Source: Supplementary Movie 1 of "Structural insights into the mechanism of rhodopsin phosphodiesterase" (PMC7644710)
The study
The authors examine Rh-PDE, a light-dependent enzyme from the choanoflagellate Salpingoeca rosetta. One chain contains a membrane-embedded rhodopsin domain, a 76-residue linker and a cytosolic phosphodiesterase domain that breaks down cAMP and cGMP. They use crystallography, mutants, modelling and high-speed atomic force microscopy (HS-AFM).

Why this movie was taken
Crystals of the full-length protein could not be obtained, so single purified full-length molecules were imaged by HS-AFM (tapping mode, in buffer, room temperature) on a mica surface. There are no cells and no fluorescent markers; the orange scale is a surface height map, by the usual AFM convention black is low and brighter is higher. Images were background-subtracted and noise-filtered. The paper imaged the protein both in detergent and reconstituted in lipid; which preparation this movie shows is not stated, nor is any illumination. Single panel, 116 frames, printed clock 0 to 11.5 s (about 0.1 s per frame). Scale bar 10 nm.

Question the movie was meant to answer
What do full-length Rh-PDE molecules look like, how are their parts arranged, and do shape or arrangement change over time?

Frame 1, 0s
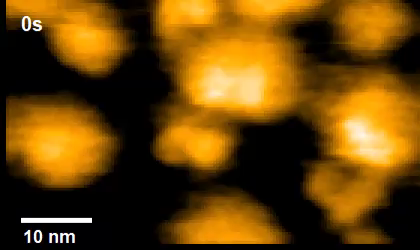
Rh-PDE joins a light sensor to a nucleotide-destroying enzyme in one chain. Its rhodopsin domain holds a retinal chromophore and normally sits in the membrane. From other work, light isomerises the retinal, and the resulting change is thought to pass through the linker to the cytosolic phosphodiesterase domain, altering how fast it hydrolyses cAMP and cGMP. Related phosphodiesterases work as dimers, so two chains may share one assembly. The experiment asks whether single molecules show that arrangement and whether their parts move, since a flexible linker could let the domains shift and would also help explain why the full-length protein resisted crystallisation.

At the start, the molecules lie scattered on the mica as separate or touching particles of unequal height and size. The central one carries two tall peaks about 5 nm apart on a lower body roughly 15–17 nm wide, a width the tip exaggerates. Its neighbour near the right edge has a tall, elongated ridge with two partly merged summits. These pairs probably represent two like domains of a dimer, perhaps the phosphodiesterase domains standing above the rhodopsin part, but height alone cannot identify them. Lower, single-peaked particles may be other orientations, monomers or fragments. One frame says nothing yet about motion.

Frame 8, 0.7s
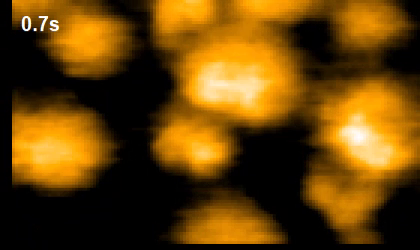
The Rh-PDE assemblies hold together and keep their overall arrangement through these first 0.7 s. The central molecule keeps its broad lower body and its elevated pair, and neither half leaves, so the pair is more likely a lasting association than a brief collision. The neighbour near the right edge also keeps its elongated ridge at nearly the same tilt. Adsorption to the mica probably helps hold both in place.

The tops are less constant. In the central molecule one peak stands higher for a few tenths of a second, the two then even out, and they now join as an uneven ridge; the neighbour's highest point also shifts along its ridge. These changes reverse and are about as large as the differences between successive scans, so they could be small rocking of flexibly linked domains or tip and scan noise. They show no directed conformational change, and without a known light stimulus they cannot be tied to retinal activation.

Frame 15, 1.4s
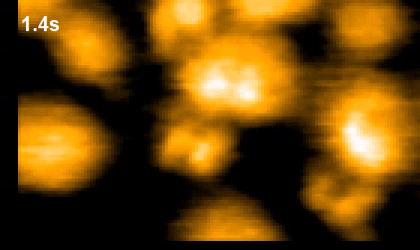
The central Rh-PDE assembly shows its two-part top again. From 0.8 to 1.3 s its summits stand taller and run together into one uneven ridge, and by 1.4 s they are distinct peaks about 5 nm apart, as at the start. Because the same pair reappears over an unchanged lower body, two lasting domains that rock slightly against each other explain it better than rearrangement or separation. Scan noise could still blur the gap, and at 0.8 and 1.3 s the tallest points reach the top of the height scale, which could hide part of it. The right-hand neighbour keeps its tilted ridge throughout, which fits the same paired architecture seen from another angle.

The low particle at upper left behaves differently. From about 0.9 s its lower side reaches progressively outward, by roughly 2 nm, and it ends elongated with a faint tail. It is probably less firmly held on the mica and is turning or sliding, perhaps pushed by the tip; a domain swinging on its linker is possible, but its identity is unknown. Nothing here points to light-driven activation.

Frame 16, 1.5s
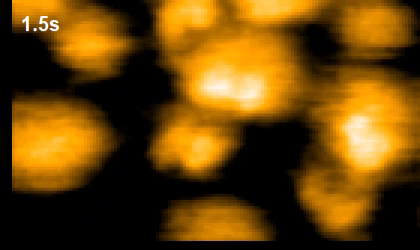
The Rh-PDE assemblies keep their architecture over this tenth of a second. The central molecule shows its two summits for a second scan running, still between 4 and 5 nm apart on the same broad body, which favours a lasting pair of domains. The right-hand neighbour's ridge looks broader, but it keeps its tilt and two merged summits, so this is no more than the usual scan-to-scan variation.

The low upper-left particle draws its lower side back by a little over 1 nm and looks more compact. Its faint tail has not vanished: a dim fringe still lies below it, now reaching toward the other side. That partial reversal weakens my earlier suggestion of progressive turning or sliding; a loosely held part that wobbles, or is dragged by the tip, now fits better. A domain moving on its linker remains possible, but one scan cannot separate it from tip effects. Nothing here shows a domain rearrangement or a response to light.

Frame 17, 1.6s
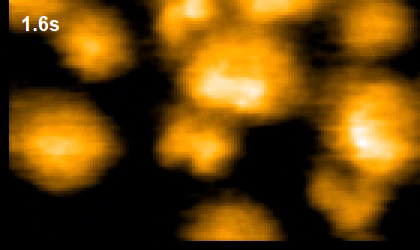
The Rh-PDE assemblies keep their architecture, and only the relief of their tops changes. In the central molecule the two summits are bridged again into one uneven ridge across the same broad body. This is the third time the pair has merged, so the state seems to come and go within a scan or two. Small rocking of two joined domains would do that, but so would limited tip resolution across a narrow gap. The right-hand neighbour's height gathers near the middle of its ridge, again without a change of overall form, and the low, hooked body beside it stays in contact. That body may be a flatter part of the same assembly or a separate molecule.

The molecules scanned toward the bottom of the field all sit up to about 2 nm to the right, while those at the top barely move; this is scan drift, not diffusion. The upper-left particle lies in the part that barely moves, so this step does not by itself explain its earlier excursion. The field was already sliding while that excursion happened, however, so distortion during the scan remains as good an explanation as real wobble.

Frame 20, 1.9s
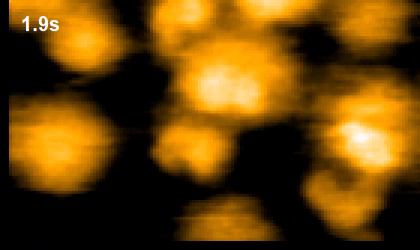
The Rh-PDE assemblies hold their architecture for another 0.3 s, with no sign of a domain leaving or swapping place. The central molecule's top stays bridged, but by 1.9 s its two halves show as broad, lower lobes with a shallow dip between them rather than sharp peaks. That intermediate form suits two joined domains rocking slightly, or a tip that only partly resolves the gap. The right-hand neighbour keeps its tilted double ridge above a lower shoulder.

The low body beneath that neighbour curves around a small hollow in every scan here, most clearly at the end. Such persistence makes the hook real relief rather than noise, though it could still be a flatter part of the assembly or a separate molecule.

The upper-left particle shifts by about 1 nm, much of it shared with other molecules near the top, so mostly drift. A faint streak below it lasts one scan; it could be a loose segment or a tip artefact, and cannot be assigned to the linker.

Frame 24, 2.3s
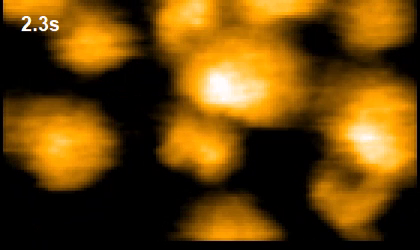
The central Rh-PDE assembly keeps its paired top, but the balance between the two halves shifts. They form an even, bridged plateau at 2.0–2.1 s, separate into two summits at 2.2 s, and by 2.3 s the left one stands clearly higher over an unchanged body. One domain may be tilting up relative to its partner, as a flexible joint would allow. A similar imbalance reversed earlier, so one scan does not establish a new conformation. The right-hand neighbour keeps its tilted ridge, and the hooked body its hollow, while the roughly 1 nm rightward shift shared by most molecules is drift.

The faint streak beneath the upper-left particle, which I called a one-scan feature, returns at 2.1–2.2 s, when that particle's lower side reaches toward the large molecule below, then disappears by 2.3 s. Recurrence makes a loose, mobile segment somewhat more plausible, though intermittent tip dragging would look alike. Its identity remains unknown, and nothing indicates lasting binding or light activation.

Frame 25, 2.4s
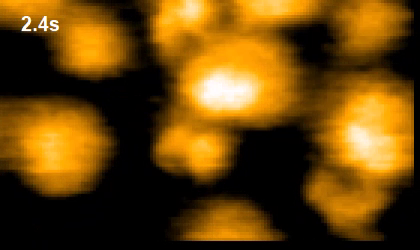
The central Rh-PDE assembly loses its left-right imbalance within one scan. The right half of its top now stands about as high as the left, so the two form a bridged plateau over the same broad body. This quick return argues against my suggestion of a tilted domain being a new conformation. A pair of domains rocking around a stable joint fits, but so does scan-to-scan height noise, since 0.1 s is the limit of what the movie resolves. Parts of both halves also reach the top of the height scale here, so a small remaining difference or gap would not show.

The right-hand neighbour keeps its tilted ridge, and the hooked body its hollow, though shallower. The small particle below the central molecule stays two-lobed, with a cleft between its halves; it could be a smaller assembly or one lying differently.

The large molecule at left reshapes its summit slightly, but a straight step crosses it along a scan line and most of its roughly 1 nm shift is shared by its neighbours, so tip and drift explain this better than domain motion. The upper-left particle shows no streak.

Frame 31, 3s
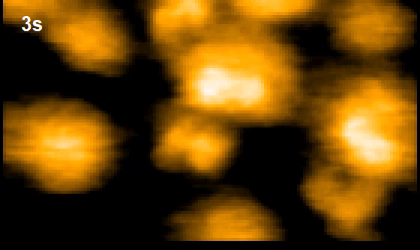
The central and right-hand Rh-PDE assemblies keep their paired architecture for another 0.6 s. The central molecule's top stays tall and mostly bridged, with only faint traces of two summits at 2.5–2.6 s, and ends as two broad lobes about 5 nm apart, joined by a ridge. Its highest parts reach the top of the height scale until 2.9 s, which hides some of the gap. After 3 s of such reversals, a stable pair of domains with limited rocking remains the simplest reading, and no separation or directed rearrangement appears. The right-hand neighbour keeps the tilt of its ridge, while its height varies along it.

The large left molecule has no such fixed pair: its summit is compact, then oblique, then diffuse, and finally drawn into bands along the scan lines. A mobile upper domain could contribute, but those bands point to unstable tip contact.

The upper-left particle changes more consistently, staying elongated obliquely from 2.8 to 3 s. Nearby molecules show no matching distortion, so it may be pivoting on the mica, slightly strengthening the case for loose attachment. It still cannot be linked to light activation.

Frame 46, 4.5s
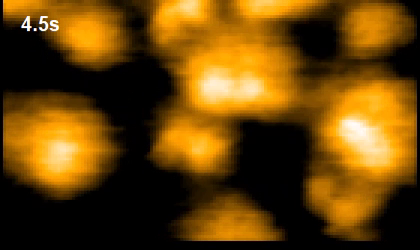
The central Rh-PDE assembly keeps its paired architecture through another 1.5 s, although its top briefly flattens. The left summit leads at 3.2 s, the pair evens into a plateau, and at 3.8–4 s both halves stand lower and spread out. By 4.2 s two distinct summits return, still about 5 nm apart at 4.5 s. The right-hand neighbour keeps a tall ridge at 3.8 s, so a general loss of height signal does not fully explain the dip. Both domains may settle or fluctuate together before recovering, but variable tip force could do the same. Either way, the recovery argues against dissociation or a lasting conformational switch.

The large left molecule changes more: its summit goes from diffuse to compact, then briefly two-part, and by 4.5 s is one peak nearer its lower side, taller than at any earlier time. Because the central molecule does not rise with it, an upper part may be lifting or shifting, though scan-line streaks still cross it and the tip could contribute.

The upper-left particle is compact again by 3.2 s, so its oblique stretch was transient and my case for pivoting weakens.

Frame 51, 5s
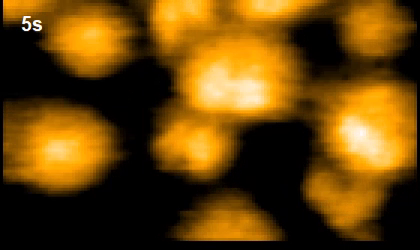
The central Rh-PDE assembly keeps its paired architecture for another half second. Its summits merge at 4.6–4.7 s, reappear as two separate peaks by 4.9 s, and are bridged again at 5 s, with the left half reaching slightly further from the small particle below. This repeats the earlier cycle, so it adds support for a stable pair with limited rocking, or a gap the tip only partly resolves, but no new conformation. The right-hand neighbour keeps its tilted ridge.

The large left molecule changes most. Its tall summit spreads and drops by 4.7–4.8 s, then gathers into a compact but lower peak at 5 s, while its outline shortens by roughly 2 nm from opposite sides, which uniform drift would not produce. A loosely held upper domain may be settling, but banding along the scan lines keeps unstable tip contact equally likely. Because the right-hand ridge stays tall, the lowering is local. Nothing separates, and nothing points to light activation.

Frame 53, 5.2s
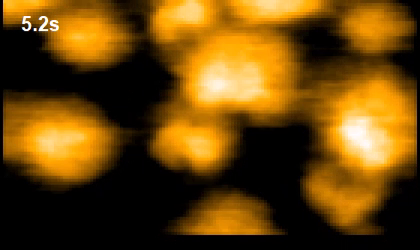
The Rh-PDE assemblies keep their architecture for another 0.2 s. The central molecule's two summits are distinct at 5.1 s, then bridge again with the left half standing higher at 5.2 s, another reversal over the same broad body. The right-hand neighbour's ridge keeps its tilt and stays tall, and the hooked body beneath it keeps its hollow.

The large left molecule does not hold the compact peak it had at 5 s. Its summit becomes an oblique, two-part rise at 5.1 s and a broader ridge lying more nearly along the scan lines at 5.2 s. This weakens my suggestion that an upper domain was settling; a loosely held part that keeps shifting fits better, as does unstable tip contact. The two-part form might reflect paired domains like the central molecule's, but it is too brief to show that.

Most molecules move together by just under 1 nm, so that displacement is drift. Nothing separates or shows a directed change.

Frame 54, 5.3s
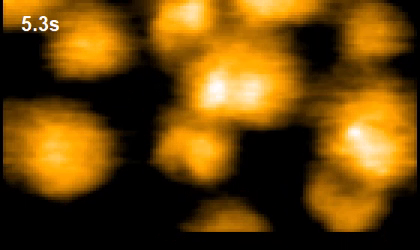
The central Rh-PDE assembly parts its top again within one scan: the bridged rise of 5.2 s becomes two distinct summits, still about 5 nm apart and with the left one slightly higher. This return to the same spacing supports a lasting pair of domains, with the bridging due to slight rocking or limited tip resolution. The right-hand neighbour keeps its tilted ridge, although its highest point narrows to the end nearest the central molecule.

The large left molecule loses the broad ridge that lay along the scan lines. Its top is now lower and patchy, over a rounder body. Because the central summits stay tall, this lowering is local, so a loosely held upper part may be shifting, but residual streaks leave unstable tip contact just as likely. The brief two-part form has not lasted, so it gives no support for a dimer there.

Most molecules shift downward together by roughly 1 nm, which is drift. Nothing separates.

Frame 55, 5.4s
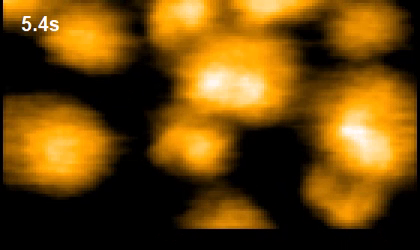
The Rh-PDE assemblies keep their paired architecture, and only their tops and flanks change. The central molecule's two summits, distinct at 5.3 s, are now bridged along their lower side, with the right half spread into a broader lobe. This is the same reversal as before, and fits two joined domains rocking slightly or a gap the tip only partly resolves.

The right-hand neighbour's narrow high point broadens back into a tall ridge at the same tilt, so its concentration at one end was transient. Its lower body reaches roughly 1–2 nm closer to the particle above, but a faint bridge was already there and drift during the scan could contribute, so this is not evidence of binding.

The upper-left particle is oblique again, as at 2.8–3 s. Recurrence modestly revives loose attachment, although one scan could be distorted. The large left molecule stays low and diffuse. Most molecules move up together by just under 1 nm, undoing the last drift.

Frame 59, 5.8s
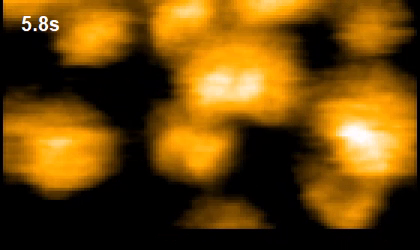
The Rh-PDE assemblies keep their paired architecture, while the particles on the left keep changing. The central molecule's two summits stay bridged through 5.6 s, spread into a lower, broader top at 5.7 s, and at 5.8 s stand as even lobes with a narrow cleft between them. The right-hand neighbour's height gathers again at the end nearest the central molecule, as at 5.3 s. Because that imbalance has come and gone before, it suggests reversible rocking or height noise rather than a switch.

The upper-left particle tapers away from its old axis until 5.7 s, then within one scan its outer side draws in by about 1 nm and its long axis leans the opposite way. Its lower edge now ends abruptly along a scan line, and a similar straight step crosses the large left molecule in the same scan, so a tip slip or a mid-scan jump fits better than a pivot.

The large left molecule does not stay low: at 5.5–5.6 s it regains a small central peak about as tall as at 5 s, then flattens at 5.7 s. Its top therefore rises and falls reversibly, and the scan-line steps make unstable tip contact a likely cause.

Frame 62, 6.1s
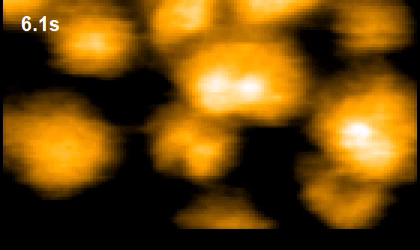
The Rh-PDE assemblies keep their paired architecture, while the large left molecule shows a smoother, lower top. Its patchy, streaked relief becomes a rounded dome with one weak central rise by 6.1 s, its lowest so far but only a few per cent below its height at the start. Streaks still cross it at 6 s and have largely gone at 6.1 s, and the central and right-hand molecules stay tall, so the dip is local. An upper part may have sunk against the body, but three scans are too few to call that settled, because this top has risen and fallen repeatedly. It cannot be assigned to a particular domain or to light.

The upper-left particle's lower side is back by 5.9 s, and by 6.1 s it is compact around a central peak. This fast recovery supports a mid-scan jump or tip slip at 5.8 s.

In the central molecule, the two summits bridge at 6 s and part again at 6.1 s, with similar spacing. The right-hand neighbour's height evens along its ridge, then gathers again toward the central molecule, repeating its earlier reversible imbalance.

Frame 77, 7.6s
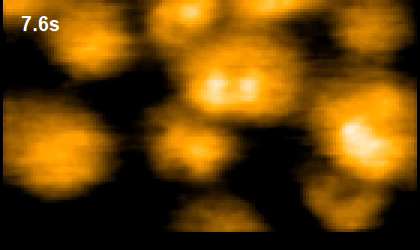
All the Rh-PDE particles lose height together partway through this 1.5 s, so a change in imaging has to be separated from any motion. At 6.6–6.7 s the central, right-hand, small and large left molecules all drop by roughly 7–9% in displayed height and stay lower, and the outer flanks of the central and left molecules soften. A shift in tip shape or tapping force explains this better than domains settling in every molecule at once.

The paired architecture survives it. From 6.6 s the central molecule's two summits, previously separated by a barely visible dip, are usually parted by a clearer cleft, most plainly at 6.8 and 7.6 s, about 4.5–5 nm apart; at 7 and 7.3 s they blur again. A blunter tip would fill the cleft rather than deepen it, so a slight parting of the domains is possible, but the shared imaging change makes it uncertain. The right-hand neighbour keeps its ridge and tilt.

The large left molecule regains a modest, briefly two-part peak at 6.2–6.5 s before falling with the others, so its low dome is no evidence that an upper part tipped over or was lost. The upper-left particle's long axis swings between scans without settling. Nothing links these changes to light.

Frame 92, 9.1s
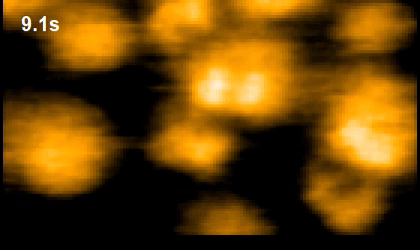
The central Rh-PDE assembly keeps its pair, and the cleft between the two domains becomes more constant. The left summit leads through most of 7.8–8.4 s, the halves are partly bridged at 8 and 8.2 s, and from 8.8 s two distinct summits show in every scan, just over 5 nm apart and separated by a deeper dip than at any earlier stretch. Overall height stays level while this happens, so the two domains may now stand slightly farther apart or the link between them lower, within the same arrangement. Because the imaging changed at about 6.6 s, a gradual change in the tip cannot be excluded. The right-hand neighbour keeps its tilted ridge.

The large left molecule has a low dome, but a modest central peak rises at 7.8–7.9 s, flattens by 8.4 s, returns at 8.7–8.8 s and weakens again. An upper part is therefore probably still present, although varying tip contact could also produce the flicker.

The upper-left particle changes shape repeatedly, with lower edges cut off along scan lines, so it gives no sign of a lasting reorientation. Thin threads beside the central and left molecules at 9.1 s follow scan lines and cannot be read as linkers.

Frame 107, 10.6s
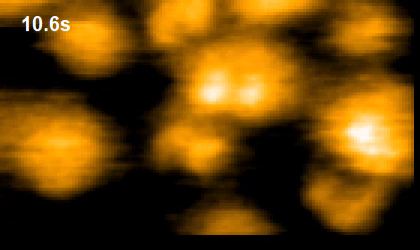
The Rh-PDE assemblies stay intact for another 1.5 s, and the central molecule's pair is now resolved in every scan. Its two summits stay just over 5 nm apart with a clear cleft, including at 9.4 and 9.8 s, and are only partly bridged at 10–10.1 s. The left summit is usually a little higher, but the right one briefly matches or exceeds it at 10.1–10.2 s. A deeper, steadier cleft suggests the two domains have parted slightly within a stable assembly; a tip that now reaches farther between them would look the same.

The right-hand neighbour's two-summit ridge holds its tilt and blurs at 9.8 s. Height gathers at the end nearest the central molecule at 10 s, spreads along the ridge again at 10.2 s, and gathers once more at 10.5–10.6 s. The far end stays tall, at over four fifths of the peak, so this is the same reversible imbalance seen at 5.3 and 5.8 s rather than a domain collapsing, and changing tip contact could mimic it.

The large left molecule stays a low dome with small fluctuations, and the hooked body keeps its hollow. Nothing separates or can be tied to light.

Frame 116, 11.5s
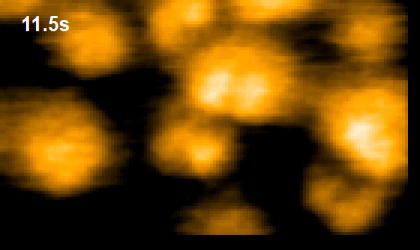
The Rh-PDE assemblies end the movie with the overall arrangement they began with, but the central pair is more clearly divided. Its two summits are nearly even at 10.8–10.9 s, the left leads at 11 s as the cleft grows shallower, and they even out again. At 11.5 s they are broader, yet still separated by a clear cleft and a little over 5 nm apart, whereas in the opening seconds the dip was often barely visible and the clearest peaks lay closer to 4.5 nm apart. A stable assembly, probably a dimer, whose two domains can part slightly would fit. The change began around the imaging shift at 6.6 s, so the tip may account for some or all of it.

The right-hand neighbour's height still favours the end nearest the central molecule, easing at 10.9 s, strengthening at 11.3 s and easing again by 11.5 s. Reversible rocking or changing tip contact fits this.

The large left molecule regains a compact peak at 11.1–11.3 s, about as tall as at 5 s, before subsiding to a modest rise. Its tall top was therefore never lost. The domains remain unidentified, and without known illumination these movements cannot be tied to activation.

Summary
Rh-PDE joins a light-sensing rhodopsin domain, through a linker, to a phosphodiesterase that breaks down cAMP and cGMP. Related phosphodiesterases work as dimers, and a relative from another choanoflagellate has been modelled as one (PMC12004702). Here single molecules lie on mica, probably restrained by adsorption.

The central assembly carries two tall domains about 5 nm apart on a broader, lower body, and keeps them for 11.5 s. Until about 6.5 s the dip between them is shallow and often vanishes within a scan. From 6.6 s it deepens, and after 9 s it is present in every scan, roughly three times deeper than early on, with the summits about 5.3 nm apart rather than 4.5–4.9 nm. At 6.6–6.7 s all the larger molecules also lose some displayed height and flanks soften, so the imaging itself changed then. The deepening continues after heights level off, so a slight parting of the domains is possible but not proven.

The right-hand neighbour keeps a tilted ridge that is usually tallest at the end nearest the central molecule, by a varying amount. The large left molecule's top rises and falls: it is tallest at 4.5 s, low with the others after 6.6 s, and briefly tall again at 11.1–11.3 s. No assembly visibly separates.

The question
The movie answers it partly. Full-length Rh-PDE appears as compact assemblies with two elevated domains on a lower body, clearest in the central molecule at 6.8 s and after 9 s. The right-hand ridge supports a similar pairing, so dimers are likely but unproven, since height maps cannot count chains. The overall arrangement persists for 11.5 s. Relative height fluctuates reversibly, and the gap between the central summits grows clearer with time, but scan noise, drift, a height scale that clips some tops before 3 s and the change at 6.6 s limit what that means. The movie does not identify rhodopsin, linker or phosphodiesterase, and without stated illumination it cannot show a light response. The enzyme is already active in the dark and light only about doubles its turnover (PMC8774190), so a large rearrangement need not be expected.

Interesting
The central and right-hand pairs sit off-centre, leaving a lower shelf on one side. A tall part set off-centre on a rounded body also appears in the paper's other two HS-AFM movies, facing different ways, so one asymmetric tip is unlikely to explain it everywhere. The shelf could be rhodopsin in detergent or a lipid disc, as used for HS-AFM of other microbial rhodopsins (PMC5974397), beside a tilted phosphodiesterase pair. Confidence is moderate for the shape and low for identity. Imaging isolated domains and empty discs would test this.

The deepening cleft in the central pair could be a real, slow loosening of a dimer or a tip change. A blunter tip would soften the flanks, as seen, but should fill the cleft. Confidence is high that the relief changed and low about its cause. Longer recordings, with a rigid reference particle in the same field and light switched on and off, would separate these.

The small particle below the central molecule has a taller right lobe and a lower left shoulder, with a notch in its lower edge. It could be a fragment, a phosphodiesterase pair without rhodopsin, or a differently oriented molecule. The hooked body keeps a hollow beside the right-hand molecule, so that relief is real, but it may be a flatter part of that assembly or a separate fragment. Mass photometry, domain-specific tags and sparser adsorption would help.

